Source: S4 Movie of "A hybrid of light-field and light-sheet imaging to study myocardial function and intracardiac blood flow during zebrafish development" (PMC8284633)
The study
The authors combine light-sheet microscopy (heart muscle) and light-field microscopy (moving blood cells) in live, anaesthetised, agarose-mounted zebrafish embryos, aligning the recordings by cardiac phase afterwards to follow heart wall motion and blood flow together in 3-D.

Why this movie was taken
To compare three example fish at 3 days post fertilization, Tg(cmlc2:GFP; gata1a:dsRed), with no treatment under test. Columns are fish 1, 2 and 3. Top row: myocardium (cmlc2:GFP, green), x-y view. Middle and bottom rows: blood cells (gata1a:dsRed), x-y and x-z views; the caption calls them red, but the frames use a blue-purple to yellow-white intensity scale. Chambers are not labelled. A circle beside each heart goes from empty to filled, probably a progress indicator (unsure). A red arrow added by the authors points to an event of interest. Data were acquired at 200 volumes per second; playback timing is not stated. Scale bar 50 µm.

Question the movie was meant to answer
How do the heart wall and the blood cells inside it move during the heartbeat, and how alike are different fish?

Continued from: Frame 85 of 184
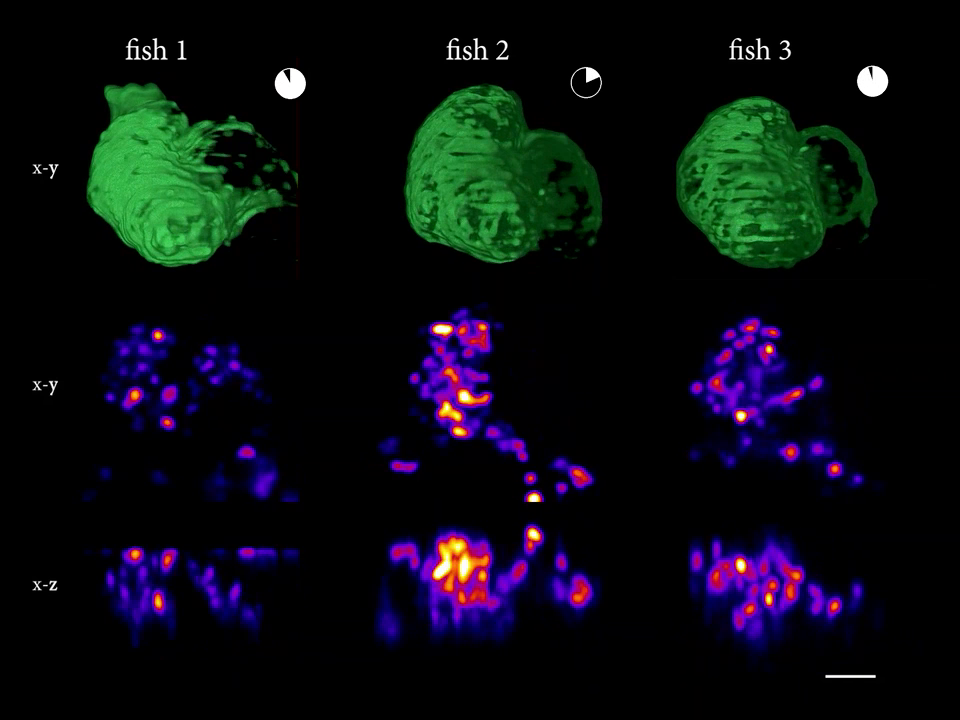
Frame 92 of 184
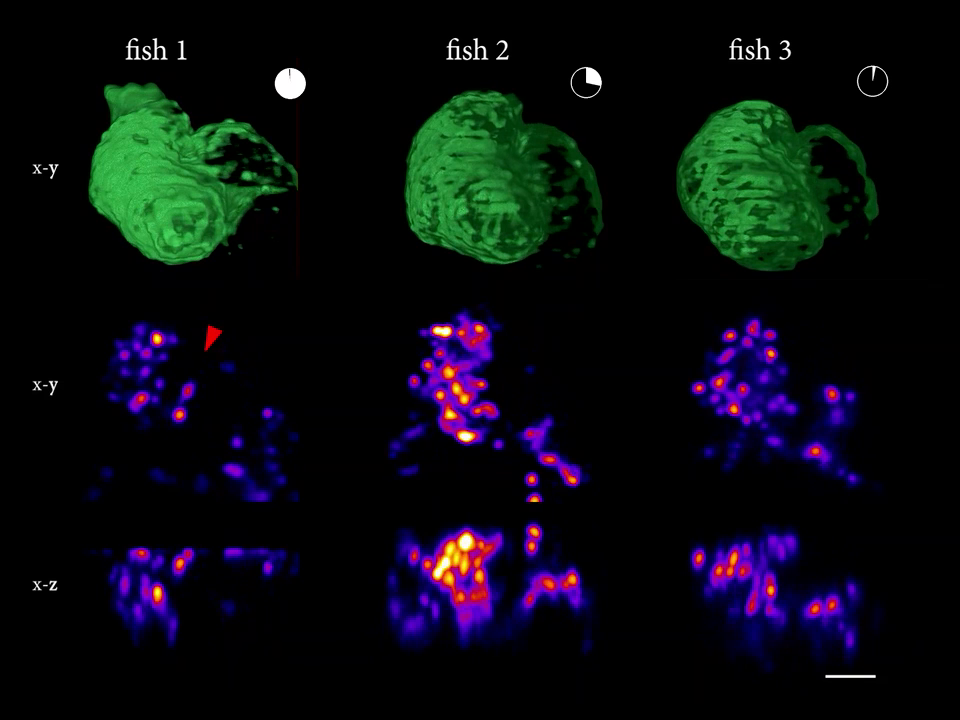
All three hearts are turning over from ventricular filling to early ventricular contraction as their atria relax. In fish 2, the atrial wall opens from nearly continuous to gappy, and inlet erythrocytes climb into its lower end. The file below its ventricle withdraws toward the atrium, reopening a gap, while the ventricle stays crowded and lowers only slightly, so little blood has visibly been ejected. In fish 3, the late canal stream ends, cells rise into the widening atrium, the ventricle's top dips, and the cells pushed out beneath the atrium turn round and head back toward it, so the venous reflux is over.

In fish 1, the authors' arrow now points between the chambers. The upper of two bright ventricular erythrocytes shifts toward the canal, while faint atrial cells sweep away from it along the outer wall and fade. Brief backflow before the canal closes would explain this, but atrial relaxation could too, and no cell is seen crossing.

Fish 3's circle has just reset, 17 frames after fish 2's. Its cycle took 88 frames against 71 for fish 2, so its beat is slower, and the phase offset between fish drifts.

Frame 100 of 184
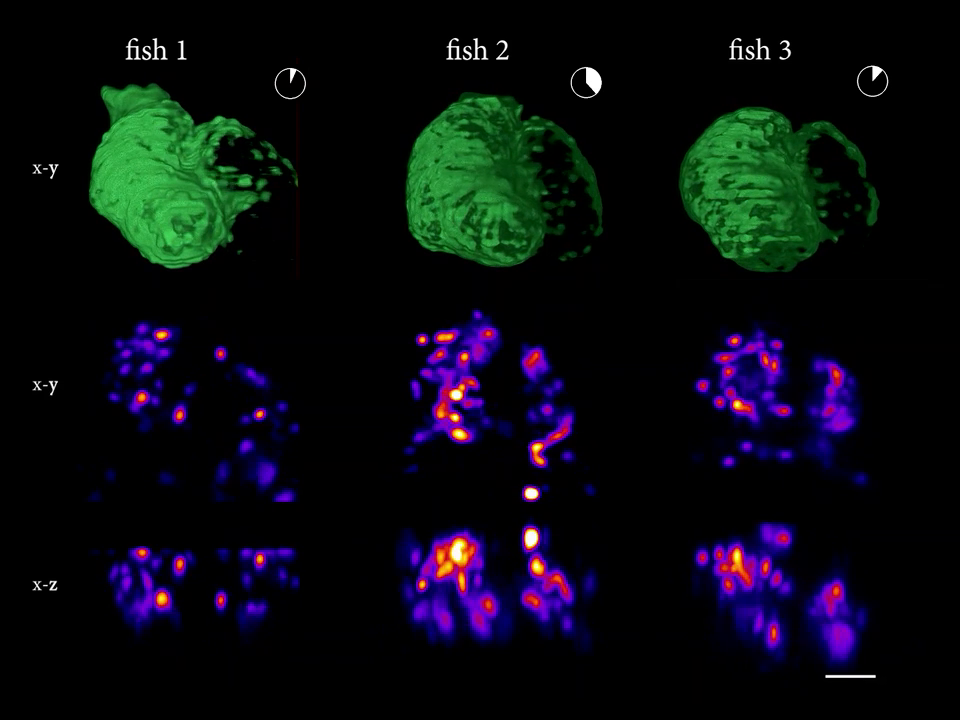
All three hearts are in early ventricular contraction with atrial refilling, and fish 1 shows blood leaking back across its canal. Beside the authors' arrow, the upper of its two bright ventricular erythrocytes elongates toward the canal, becomes a thin smear spanning both chambers in one frame, and is a compact cell just inside the atrium in the next. It covers about 45 µm in 15 ms, roughly 3 mm/s. In x-z it passes through an intermediate depth on the way, so this is almost certainly one cell crossing. The ventricle has barely begun to shrink, so the first rise in ventricular pressure probably drives it before the canal seals. Valve cells are known to be too few to prevent retrograde flow fully at this age (PMC6831700). The lower bright cell stays put and no stream follows, so the leak is brief; the escaped cell then edges slowly along the atrial wall.

Fish 2's inlet erythrocytes climb quickly to the upper atrium as its wall opens. The ventricle lowers and its cell mass thins, so ejection has begun. Fish 3's ventricle contracts too, its cells settling into a ring around a sparse center as its atrium fills with a dense column. Neither shows an obvious canal crossing.

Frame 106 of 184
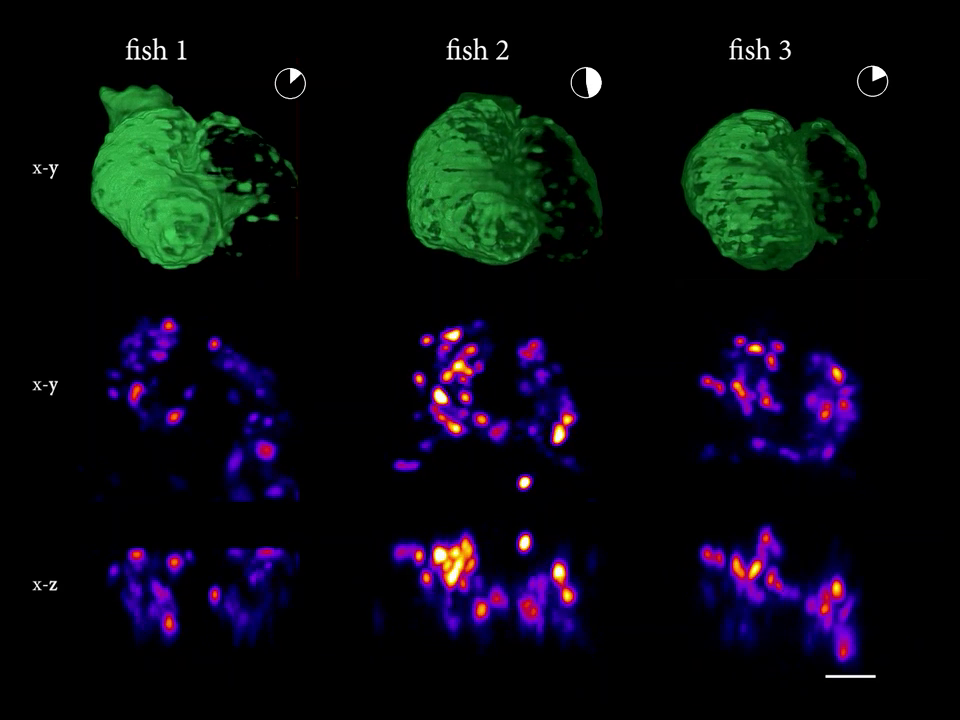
All three ventricles are now ejecting while their atria fill. In fish 1 a bright erythrocyte climbs steadily to the base of the outflow collar. The cell that leaked back stays in the atrium, edging along its wall, and no other cell visibly follows it, so the canal has probably sealed. In fish 2 the faint group at the ventricle's outflow end fades over a few frames, probably expelled, and inlet erythrocytes slide up the atrium's outer wall. Fish 3's ventricular ring breaks up as cells gather toward the presumed outflow and its atrial column spreads.

The files beneath the ventricle in fish 2 and fish 3 fill in again. In fish 2 this recurs about one beat after the file I described earlier, so it is tied to ventricular systole. Regurgitation would share that timing, but x-z shows the cells advancing as a layer below the ventricular mass, some having come from beyond the ventricle's far side, so they seem to pass under the chamber rather than out of it. A relaxing atrium drawing in venous blood explains both the timing and the route.

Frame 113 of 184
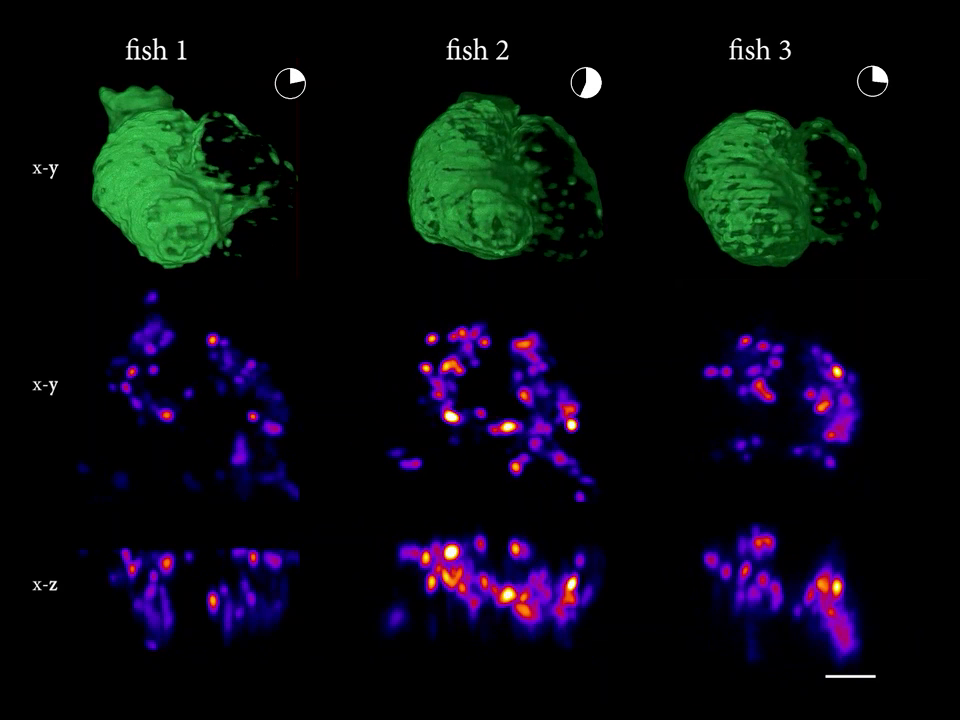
All three ventricles are still ejecting while their atria fill, and fish 1 now shows an erythrocyte leaving the heart. The cell at the base of its outflow collar climbs through the collar to just beyond its rim, quickening and dimming on the way. The cell that leaked back stays near the canal, so no renewed leak is visible.

In fish 2, bright erythrocytes advance steadily along the ventricle's lower edge toward the atrium. In projection they seem to peel off the ventricular ring, but in x-z they lie below the ring's cells and continue the deep file that came from beyond the chamber, while the strip at the canal stays empty. A separate venous path therefore remains more likely than regurgitation through an incompletely sealed canal. A second, fainter file runs up from the other venous inlet, so the two streams meet at the lower atrium, probably drawn in as the atrium relaxes and the ventricle's lower end pulls in.

Fish 3's file also moves along below the ventricle to the lower end of the atrium, then thins and breaks up, while its deep atrial column becomes denser.

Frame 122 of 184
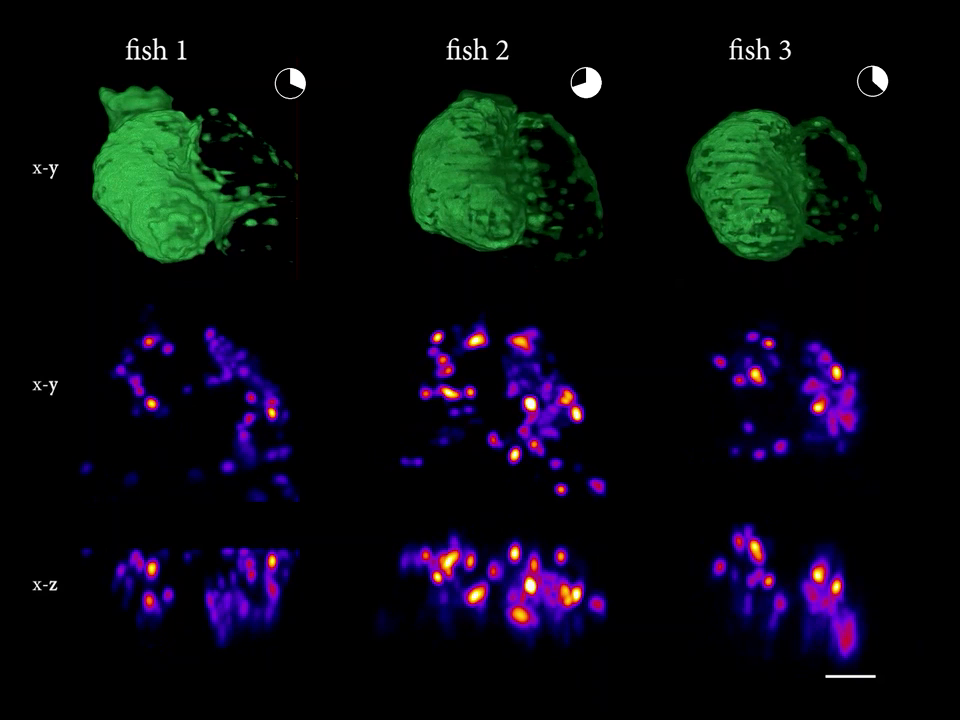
All three hearts are in late ventricular ejection while their atria approach full. In fish 2, the two brightest erythrocytes of the lower file separate: the leader slips past the ventricle's lower edge and climbs into the atrial crowd, slowing as it joins cells at a similar depth, while its partner fades among them. A gap then largely reopens behind them, as it did about one beat earlier, so this is a recurrent late-systolic transfer. Its route stays below the canal strip, which remains empty, so it probably delivers venous blood to the relaxing atrium. A neighbouring cell at a shallower depth, which had risen from the other inlet, slows almost to a halt here. Fresh cells also arrive at the venous inlet.

Fish 1's collar empties again as its lower ventricle draws in slightly, while faint inlet cells rise along the atrial wall. Fish 3's ventricle shortens and thins of cells near the outflow, and its deep atrial group grows more distinct. Both also carry a fainter row of cells beneath the ventricle toward the inlet, so this route appears to be shared by all three fish, most crowded in fish 2.

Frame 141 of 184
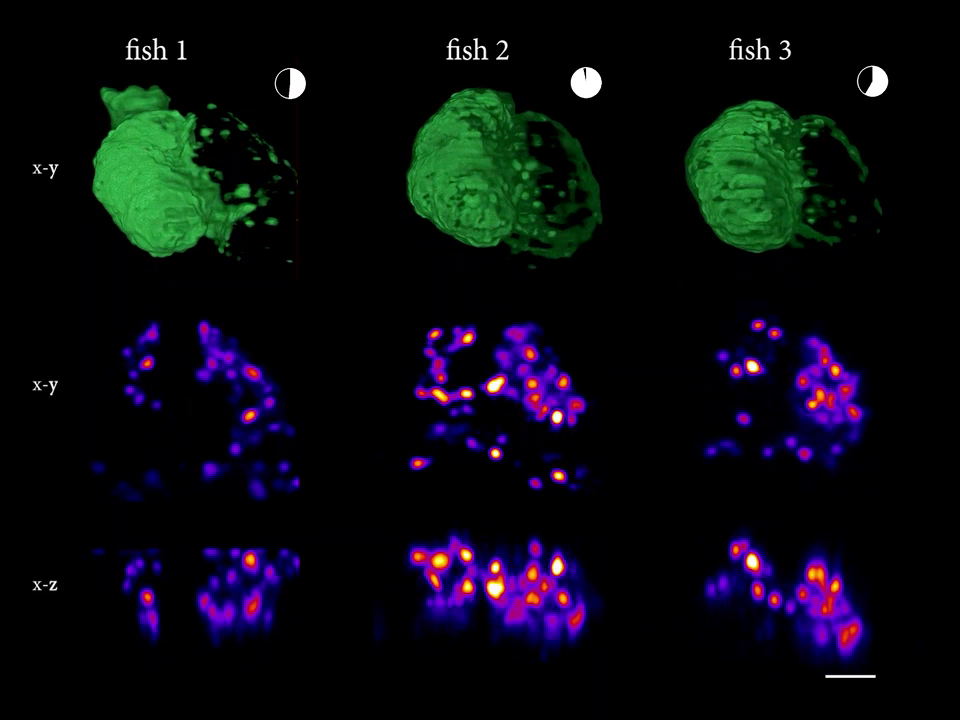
Fish 2 passes from late ejection into early ventricular relaxation, and its atrium starts to contract. The ventricle reaches its smallest size and its outflow end then rises again, while the atrial muscle closes into a nearly continuous wall. Two bright atrial erythrocytes converge beside the canal and stretch toward the ventricle, but no stream crosses yet. The same preparation occurred about 70 frames earlier, supporting the beat estimate.

A second file sweeps beneath fish 2's ventricle into the atrium, then thins to a trailing cell. Another cell follows from beyond the ventricular wall, and the transfer continues as the ventricle relaxes, when pressure should no longer drive blood backward. That timing is further evidence that the file is venous. The shallow cell that had nearly stopped also climbs into the atrium, so it belongs to the same inflow.

Fish 1 and fish 3 lag near end-systole, with few ventricular cells and well-stocked atria. Fish 3's outflow end rises slightly, perhaps beginning relaxation, while cells gather beneath its ventricle.

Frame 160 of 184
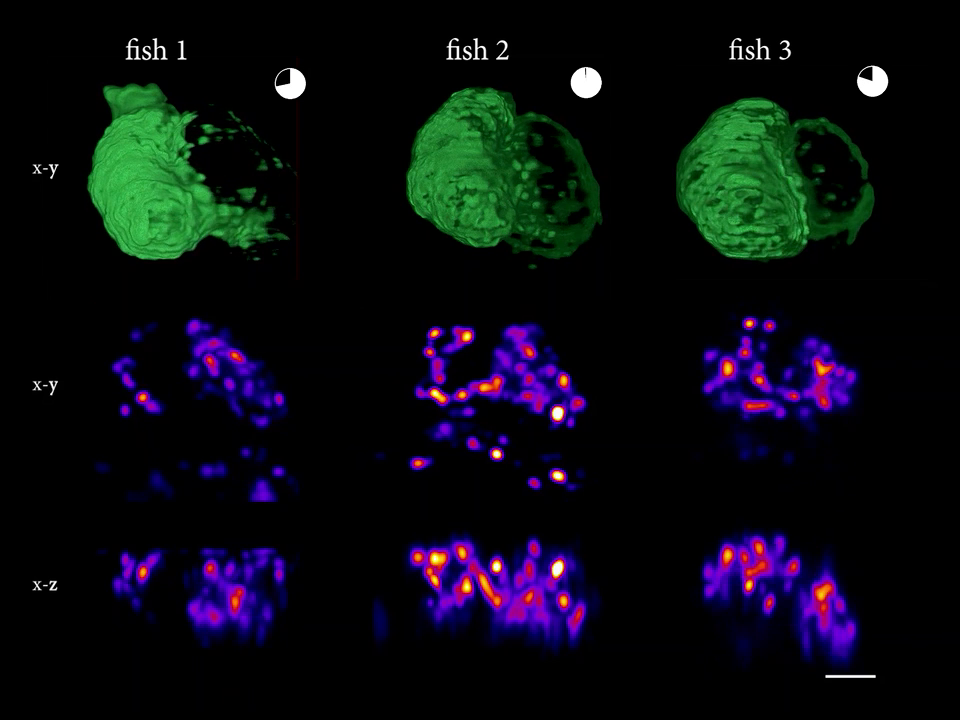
Fish 3 moves from end-systole into rapid ventricular filling. Its ventricle widens first while the atrium is still crowded, then atrial erythrocytes form a wedge pointing at the canal, bridge it within a few frames and begin to spread through the ventricle. The atrial muscle closes into a smaller, nearly continuous ring. Relaxation probably starts the expansion and atrial contraction then drives most of it, as about 87 frames earlier, which supports this fish's slower beat. The cells beneath its ventricle fade meanwhile.

In fish 1 the ventricle relaxes and its lower end broadens. Beside the authors' arrow, a faint erythrocyte reappears in the outflow collar, moves back into the ventricle over several frames and settles along the wall, before any visible canal stream. This recurs one beat after the earlier return at the same place, so brief reflux from the outflow tract is a repeated part of this heart's early relaxation. Its atrial cells bunch toward the canal without clearly crossing.

Fish 2's sequence has ended on a held frame after two full beats, so its stillness is not a cardiac pause.

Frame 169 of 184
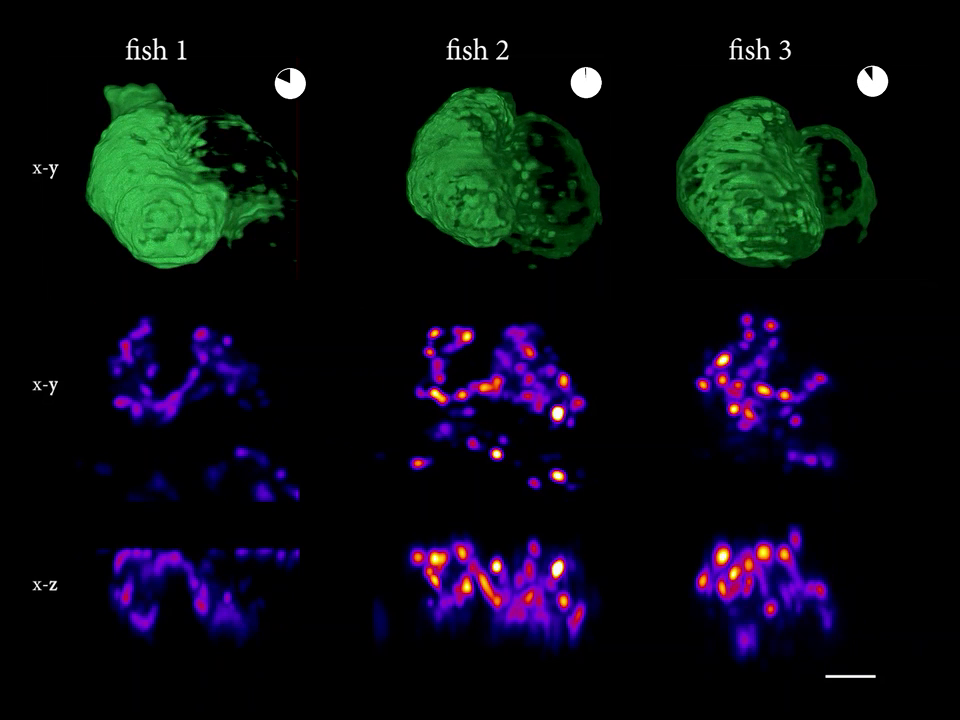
Fish 1 and fish 3 are both in active ventricular filling, with fish 3 nearer the end. In fish 3, erythrocytes leave the atrium in bulk over the first few frames, closing the x-z gap. Flow then slows to a thin stream, leaving a sparse atrium with drawn-in muscle beside a ventricle bulging toward the canal and downward. The rapid emptying fits an atrial contraction that is now waning.

Fish 1 progresses from bunched atrial cells to a narrow file through the canal. Its lower ventricle expands and cells line its walls around a sparse center. As in fish 2, inflow probably enters as a narrow jet and then turns along the wall.

Cells reappear beneath fish 3's atrium as it contracts, about a beat after the first time. One brightens there and is then drawn out away from the atrium, the reverse of the systolic direction. Both timing and direction therefore favor venous reflux from the contracting atrium. Fish 2 remains a held frame.

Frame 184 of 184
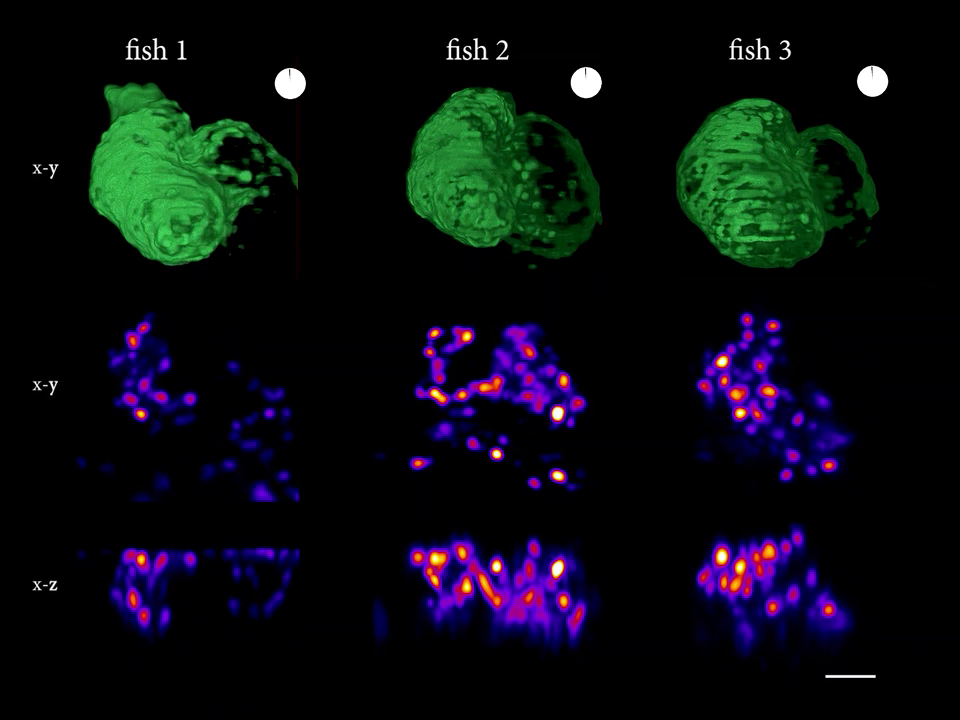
Fish 1 completes ventricular filling as its atrium contracts. Its canal file breaks into single erythrocytes, which slow inside the ventricle. The last atrial cells beside the canal do not clearly follow: they draw out into an arc and sweep away along the outer atrial wall, as others did one beat earlier, while a thin streak briefly spans the canal without a traceable direction. The atrium is left nearly empty, with its muscle drawn into a smaller rim. Faint cells then gather at its lower end, spreading around a hollow center in x-z. They are probably venous blood beginning the next fill, though reflux pushed out by atrial contraction is possible. The ventricle narrows slightly, perhaps starting to contract, but cells near the outflow stay put, so ejection is not yet visible.

Fish 3's canal stream ends early, and more cells appear beneath its atrium before its sequence also stops on a held frame. Continued reflux is likely, but newly arriving blood is not excluded.

All three fish thus share the same order: relaxation, atrial-driven filling, ejection. They differ in timing, with fish 2 beating fastest, and in how visible the brief return flows are.

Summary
In each fish, an atrium with a thin, gappy cmlc2:GFP wall feeds a thicker ventricle through a narrow canal. At 5 ms per frame, supported by a companion movie's 920 ms clock for two beats, the circles give beats of 0.36 s in fish 2, 0.44 s in fish 3 and 0.46 s in fish 1, so two beats were shown.

Fish 2 filled its ventricle over frames 1–16, shrank to its smallest near frame 64, refilled by about frame 85 and was smallest again near frame 132; its sequence is a held frame from 142. Fish 1 and fish 3 began near full. Fish 3 was smallest near frames 44 and 132, fish 1 near 52 and 140. Both relaxed slowly, then refilled rapidly by about frames 80–85 and 164–175.

Ventricular relaxation probably starts each expansion but brings in little blood. As the atrium contracts, the ventricle goes from about a quarter to nine tenths of its regained projected area within 40–55 ms, with erythrocytes crossing the canal in a narrow stream. The ventricle ejects while the relaxing atrium draws in venous blood. Some erythrocytes remained in the ventricle at end-systole. Brief reversals occur at the outflow, canal and venous inlet, but valves are unlabelled.

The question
The movie answers this partly. The chambers fill and empty alternately, and erythrocytes follow: atrium-rich while the ventricle is small (frame 45), ventricle-rich once the atrium draws in (frame 85, clearest in fish 2). Frames 75–85 and 152–173 show the canal stream, and frames 106–113 show a cell leaving through fish 1's outflow.

All three fish share this order but differ in beat length, cell number, starting phase and visible return flow. Comparison is qualitative, with three fish and two beats. Wall and blood were recorded separately and aligned by phase, so beat-specific coupling, pressure and valve action remain unresolved.

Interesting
1. The atrium seems to fill from two sides. Beneath every ventricle a file of erythrocytes runs toward the atrium in systole, most crowded in fish 2 (frames 26–66, 97–141). It is probably a common cardinal vein: it lies deeper than the ventricular cells, starts beyond the ventricle's far wall, and enters below a canal strip that stays empty. In fish 3 it reverses as the atrium contracts (frames 78–87, 165–171), suggesting venous reflux. Confidence is fairly high for the route, moderate for reflux. Labelled endocardium and 3-D cell tracking would settle both.

2. In fish 1, a cell crosses back into the atrium as contraction begins (frames 92–95), perhaps echoing a fainter event at frames 2–8, and cells return from the outflow as relaxation begins (frames 53–60 and 148–155). Both fit immature valves: retrograde canal flow is known at 72 hours (PMC6831700), and outflow is bidirectional while only cushions are present (PMC6779468). Confidence is high for the outflow, fairly high for the single crossing. Imaging labelled leaflets across many beats would test how regular they are.

3. Erythrocytes often line the ventricular wall around a sparse center (frames 79, 100, 113). A jet turning along the wall, or trabeculae retaining cells, could cause this. The pattern is fairly clear, the cause speculative. Plasma tracers, and embryos lacking trabeculae such as *erbb2* mutants, could separate these.

